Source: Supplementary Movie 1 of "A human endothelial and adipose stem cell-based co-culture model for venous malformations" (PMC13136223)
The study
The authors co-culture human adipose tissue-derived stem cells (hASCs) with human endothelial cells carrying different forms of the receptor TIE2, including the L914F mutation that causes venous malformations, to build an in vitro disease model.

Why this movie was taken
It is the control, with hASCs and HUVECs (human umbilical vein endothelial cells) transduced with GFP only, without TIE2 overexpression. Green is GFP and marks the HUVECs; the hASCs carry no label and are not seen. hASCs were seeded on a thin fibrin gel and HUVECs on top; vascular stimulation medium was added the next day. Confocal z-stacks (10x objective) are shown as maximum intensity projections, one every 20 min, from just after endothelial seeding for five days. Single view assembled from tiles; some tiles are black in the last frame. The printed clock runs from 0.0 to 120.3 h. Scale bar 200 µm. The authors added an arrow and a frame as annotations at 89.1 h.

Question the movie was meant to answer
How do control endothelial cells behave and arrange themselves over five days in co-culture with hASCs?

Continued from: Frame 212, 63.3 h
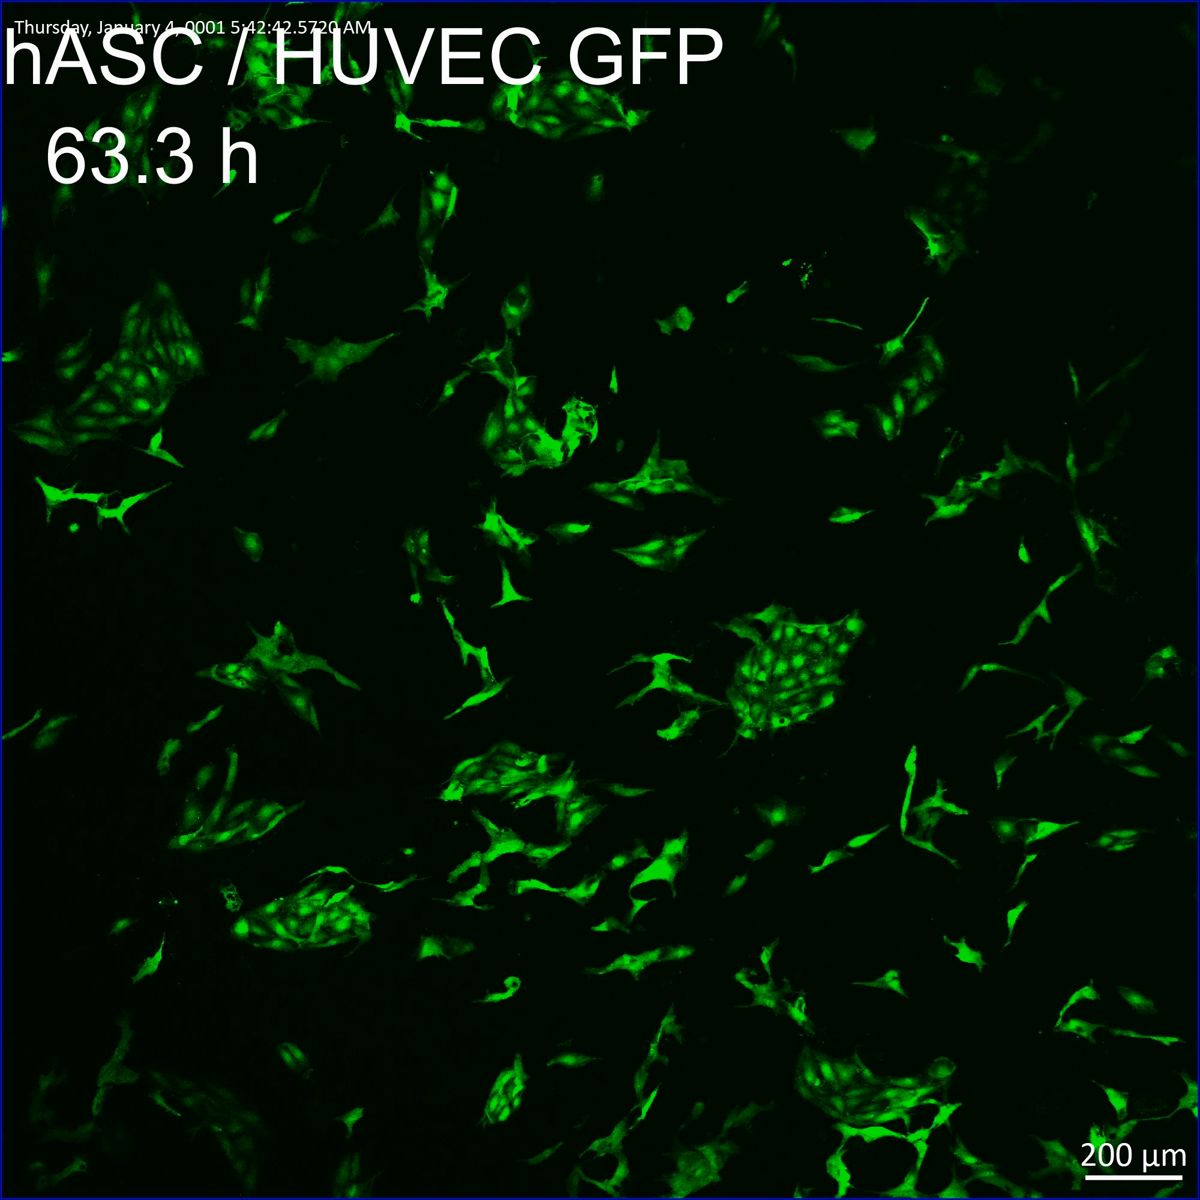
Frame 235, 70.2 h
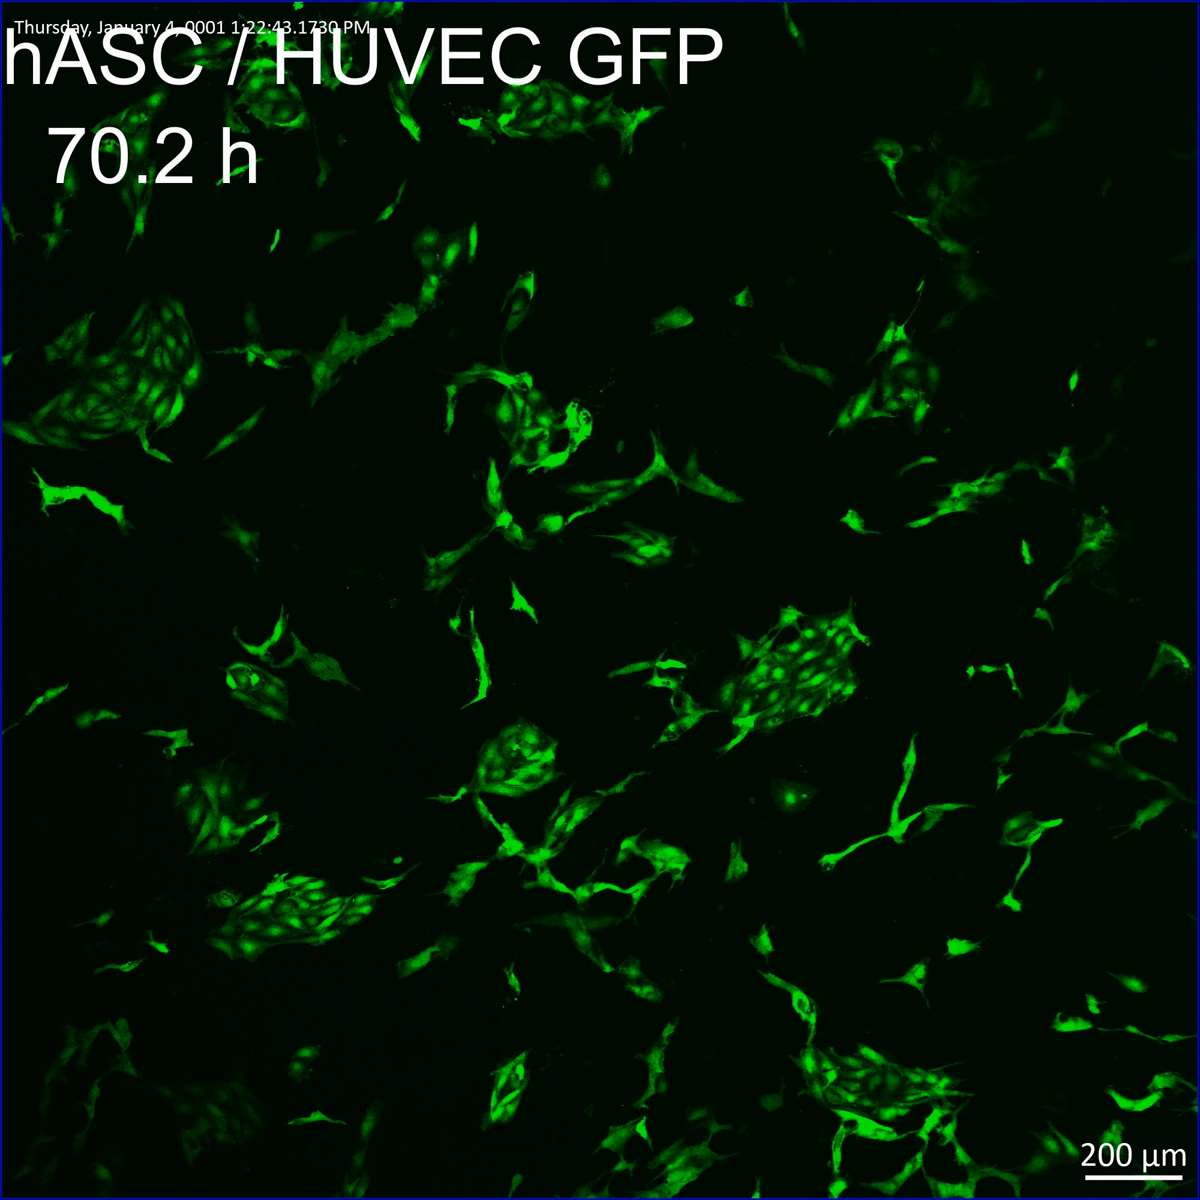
The endothelial cells are now separating more clearly into two arrangements: compact islands, and thin cords that link cells or run out from islands. Below the centre, the upper part of the curved band drew into a rounded, tightly packed island by about 67.8 h, while its right-hand limb pulled away, so the band joined at 62 h was temporary. The strand fragments beneath meanwhile reconnected, and by 70.2 h they form a branched cord running from the island through a node to the cells on the right. Tension from the contracting island may help straighten these links, provided the junctions hold.

Cords also gained cells elsewhere. In the upper left, a flat cell and a file above it merged by 69 h into a cord roughly 400 µm long, and spindles just above the centre joined end to end by 70.2 h. At the lower right, a short cord now reaches an island. The dense core persists, but its cells are more elongated and its corners drawn out, so cobblestone packing is not fixed. Links remain local.

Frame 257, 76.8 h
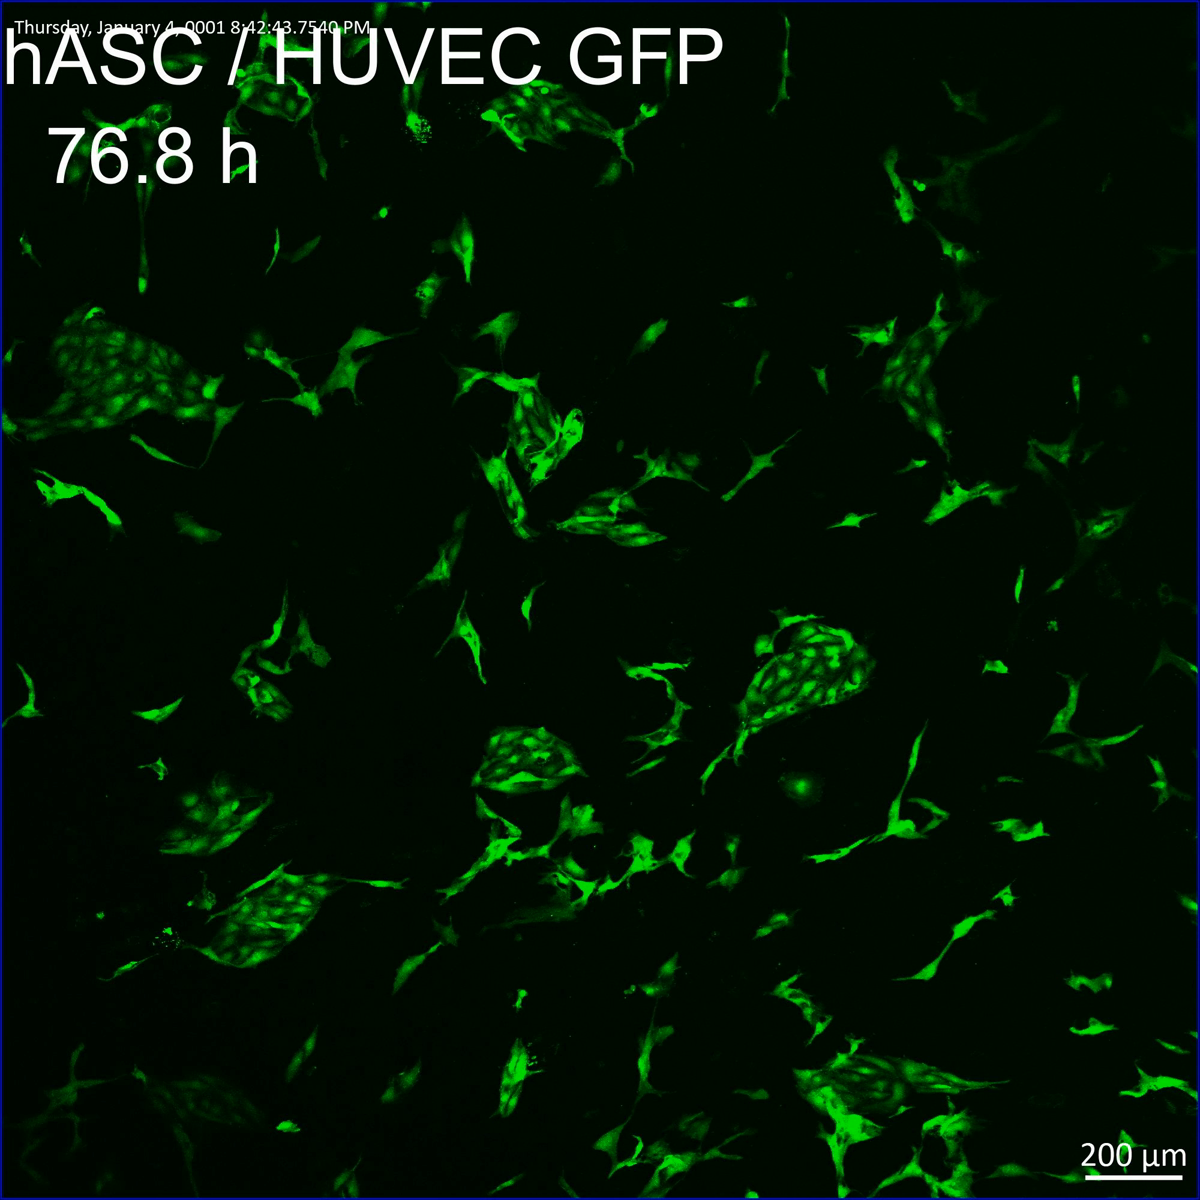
The endothelial cells are still favouring compact islands over lasting cords, and two of the links gained at 70.2 h have failed. The upper-left cord broke up by about 73 h, and its flat cells now reach toward neighbours on their left instead. Below the centre, the branched cord parted from its island by about 72–73 h. The island's lower edge then smoothed into a dome, as expected if cortical tension rounds a margin once its link is lost, while the cord persists as irregular, linked cells.

The dense core smoothed its ragged corners but kept a tail of spindles, and its left-hand neighbours have separated from it again. Just above the centre, the end-to-end file broke, and some of its spindles packed side by side.

Nearby, a lone spindle shrank to a compact body with specks by 72.3 h. That body stayed in place and drew out into a small spindle again by about 76 h, so it probably blebbed and recovered, and specks alone do not prove apoptosis. Similar clusters elsewhere probably include dying cells. No connected network exists.

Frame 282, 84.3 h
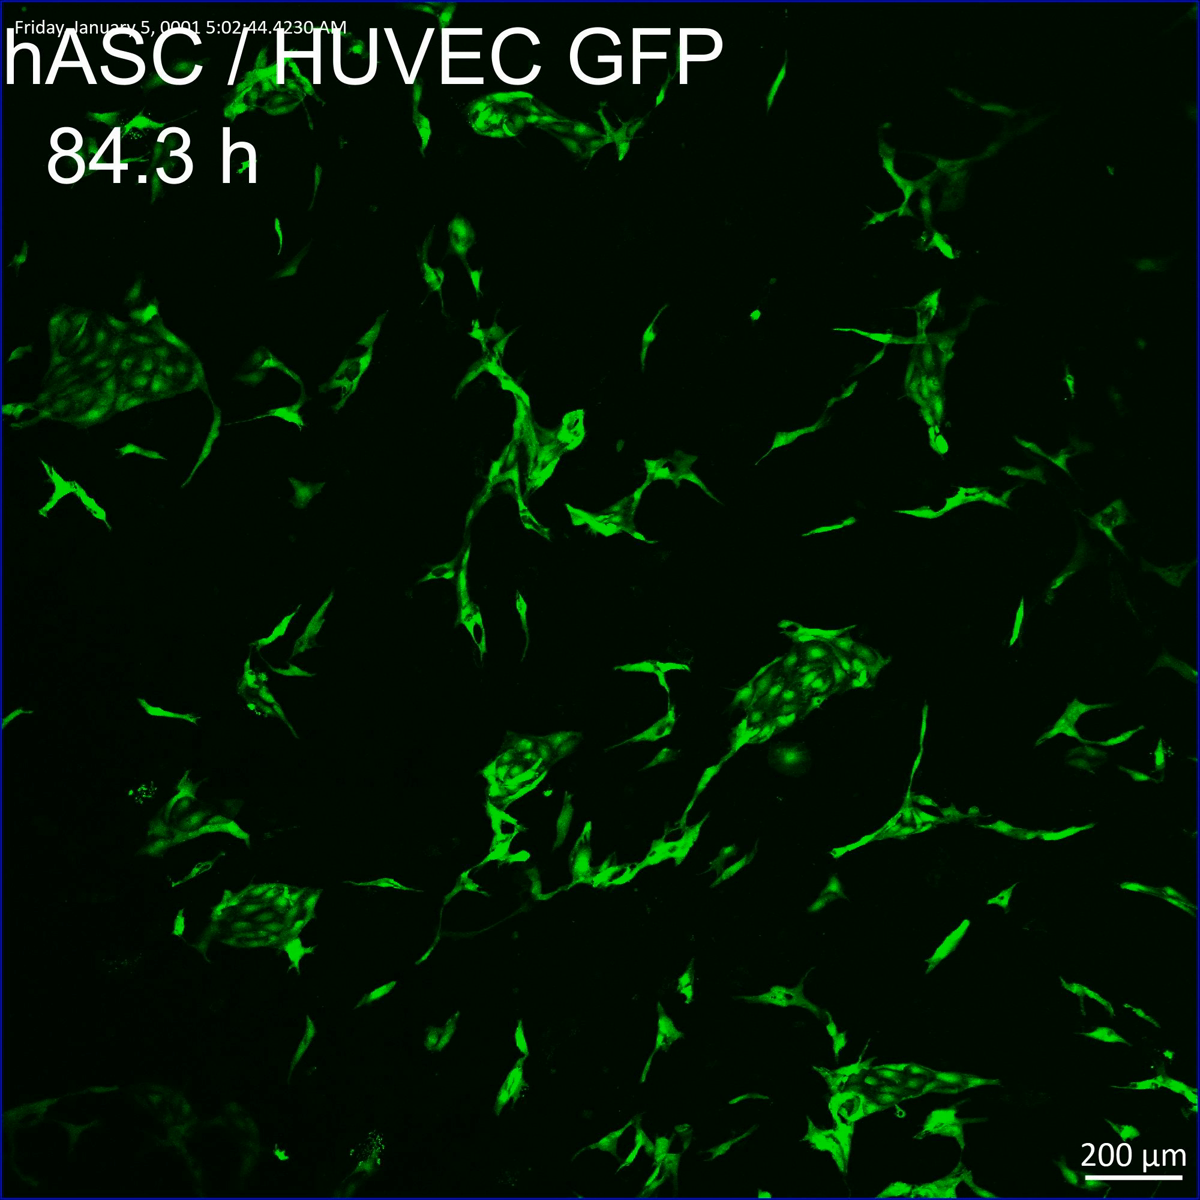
The balance is shifting from islands toward cords: endothelial cells are drawing out and joining end to end, so my 76.8 h reading that islands were favoured no longer holds. The dense core narrowed and sent its tail of spindles downward until, by about 83–84 h, it met the cord below the centre. That cord had tightened from irregular linked cells into a smoother strand. The island beside it regained a link to cells beneath by about 80 h and has since shrunk and elongated, probably feeding cells into the branch.

Above the centre, the ragged clump stretched out and joined spindles below, forming a branched cord roughly 600 µm long. In the upper right, a file now runs from an island. Such lengthening fits leading cells pulling followers through cadherin junctions, perhaps along hASC-remodelled matrix, though neither is labelled. Clusters of specks at lower left probably include dying cells.

Long-range links now exist, but many cells remain isolated, there is no field-wide network, and earlier links often failed.

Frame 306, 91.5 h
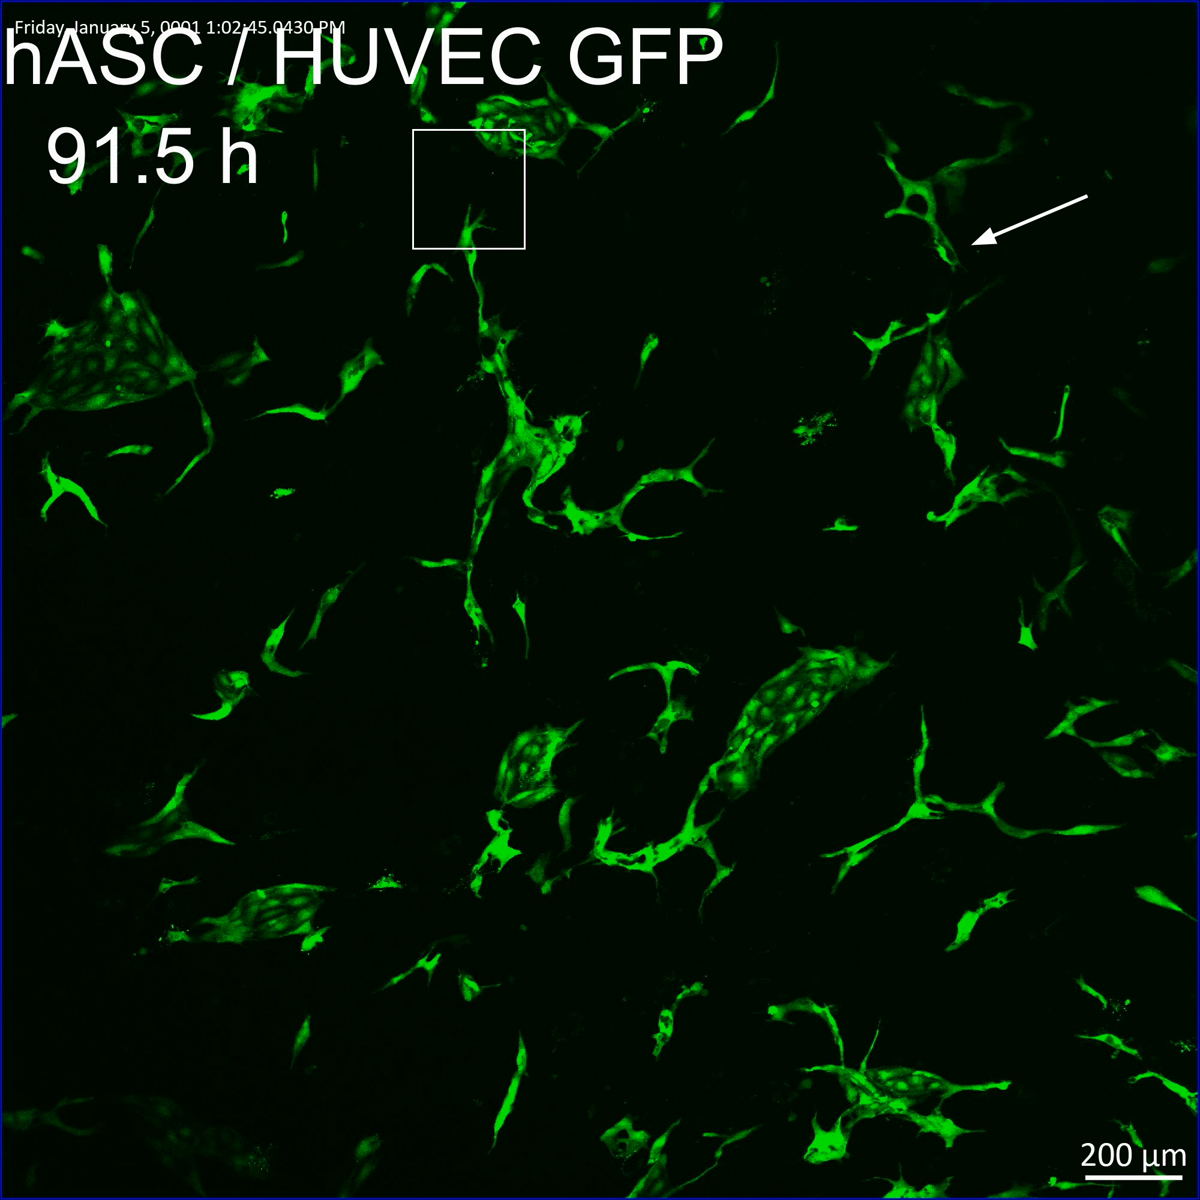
The endothelial cells are turning more of the culture into cords, and this time some links hold. The dense core right of centre stays joined to the cord below it throughout, while stretching into a tapered strip. A nearby lone cell becomes star-shaped and attaches to that cord as a side branch by about 90–91 h. Above the centre, the cord lengthens to roughly 900 µm, and the group on its right joins as a branch. At the framed site, its upper end sprouts: a slender leading cell extends fine processes into open ground below an island, as if exploring ahead of followers, perhaps toward stem-cell cues.

The arrow, which the authors' legend gives as a formed lumen, points to a short arm whose bright walls enclose a narrow slit. Just above it, cells closed around a rounder hole about 40 µm across by roughly 86–87 h, and it persists. These are good lumen candidates, though a projection cannot show whether they are sealed above and below.

Loss continues alongside: the upper-right file running from its island breaks up, and the cord below the centre separates from the cells beneath the left-hand island. Several lone cells give way to clusters of specks, probably through apoptosis. The network remains incomplete.

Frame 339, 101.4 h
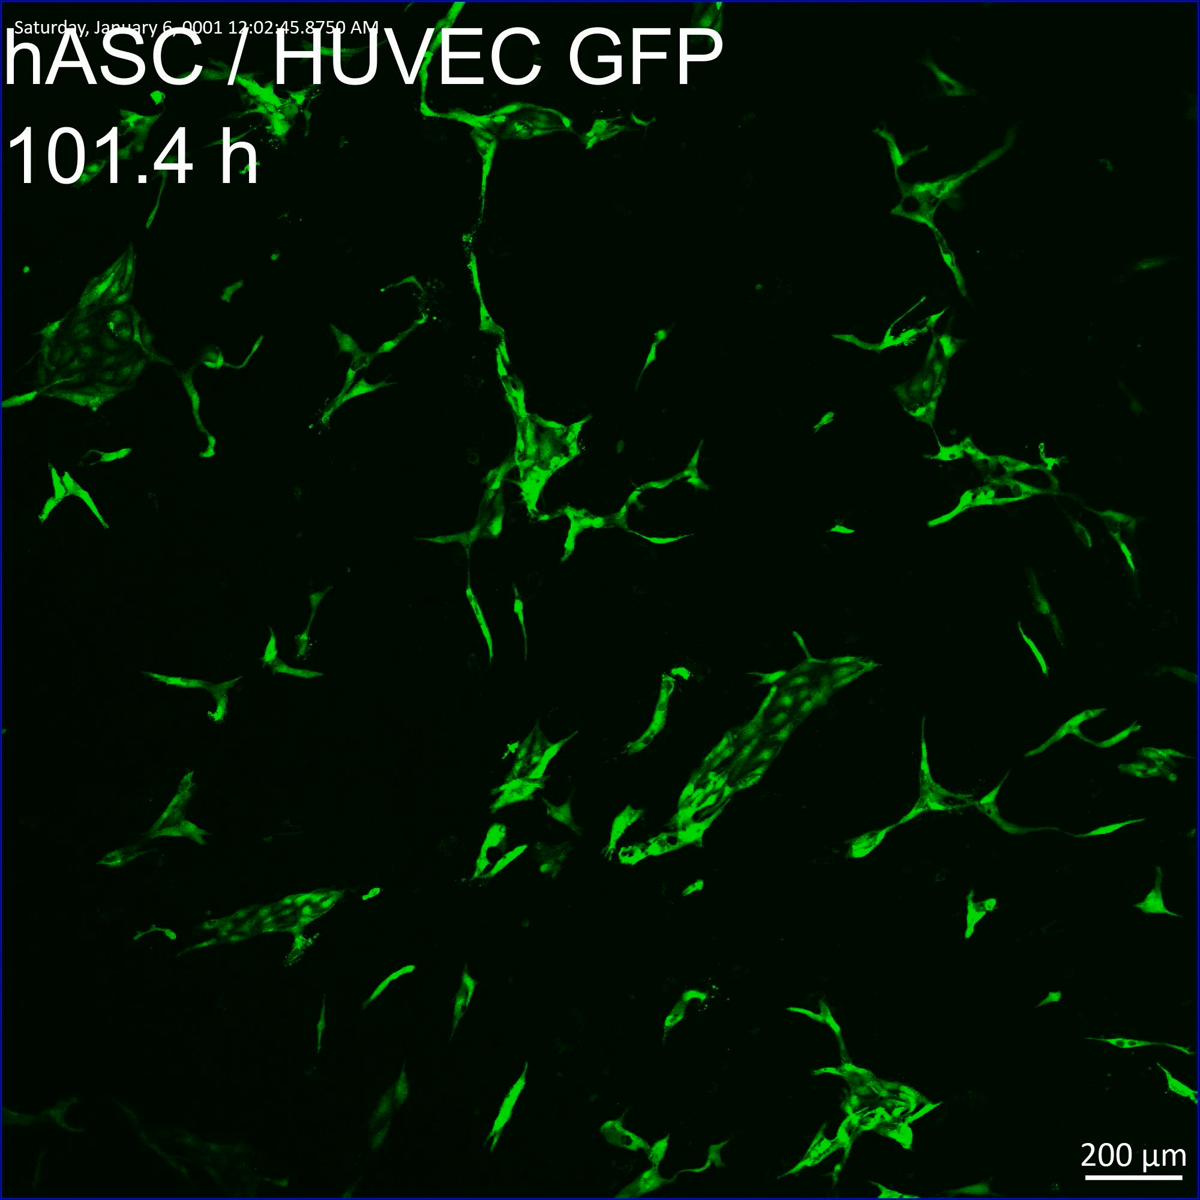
Endothelial cells are bridging gaps and merging thick cords, so several local structures now form longer ones, but one bridge is already failing. At the framed site, the sprouting tip reaches the island above by about 95 h, making a branched structure more than 1 mm long, while that island flattens from cobblestone into a strip. The linking stretch thins, and from about 100.5 h its lower part breaks into beads and specks. A linking cell is therefore probably dying, possibly after being overstretched.

Right of centre, the dense core and the cord below fuse more fully: cells fill the narrow neck by about 98 h, leaving one tapered strip roughly 650 µm long. This probably reflects collective movement along the cord. The side branch noted at 91.5 h shortens and parts by about 100 h, leaving a compact lone cell, and the cord's far tip separates, so growth still involves pruning.

Near the arrow, the slit-bearing arm lengthens and keeps its bright walls. The round hole above it persists throughout, narrowing after about 96 h from roughly 45 to 32 µm across, far longer than earlier gaps lasted. The island beneath now reaches the cells below by a fine strand. A cell left of the long cord also breaks into specks, and many groups remain isolated.

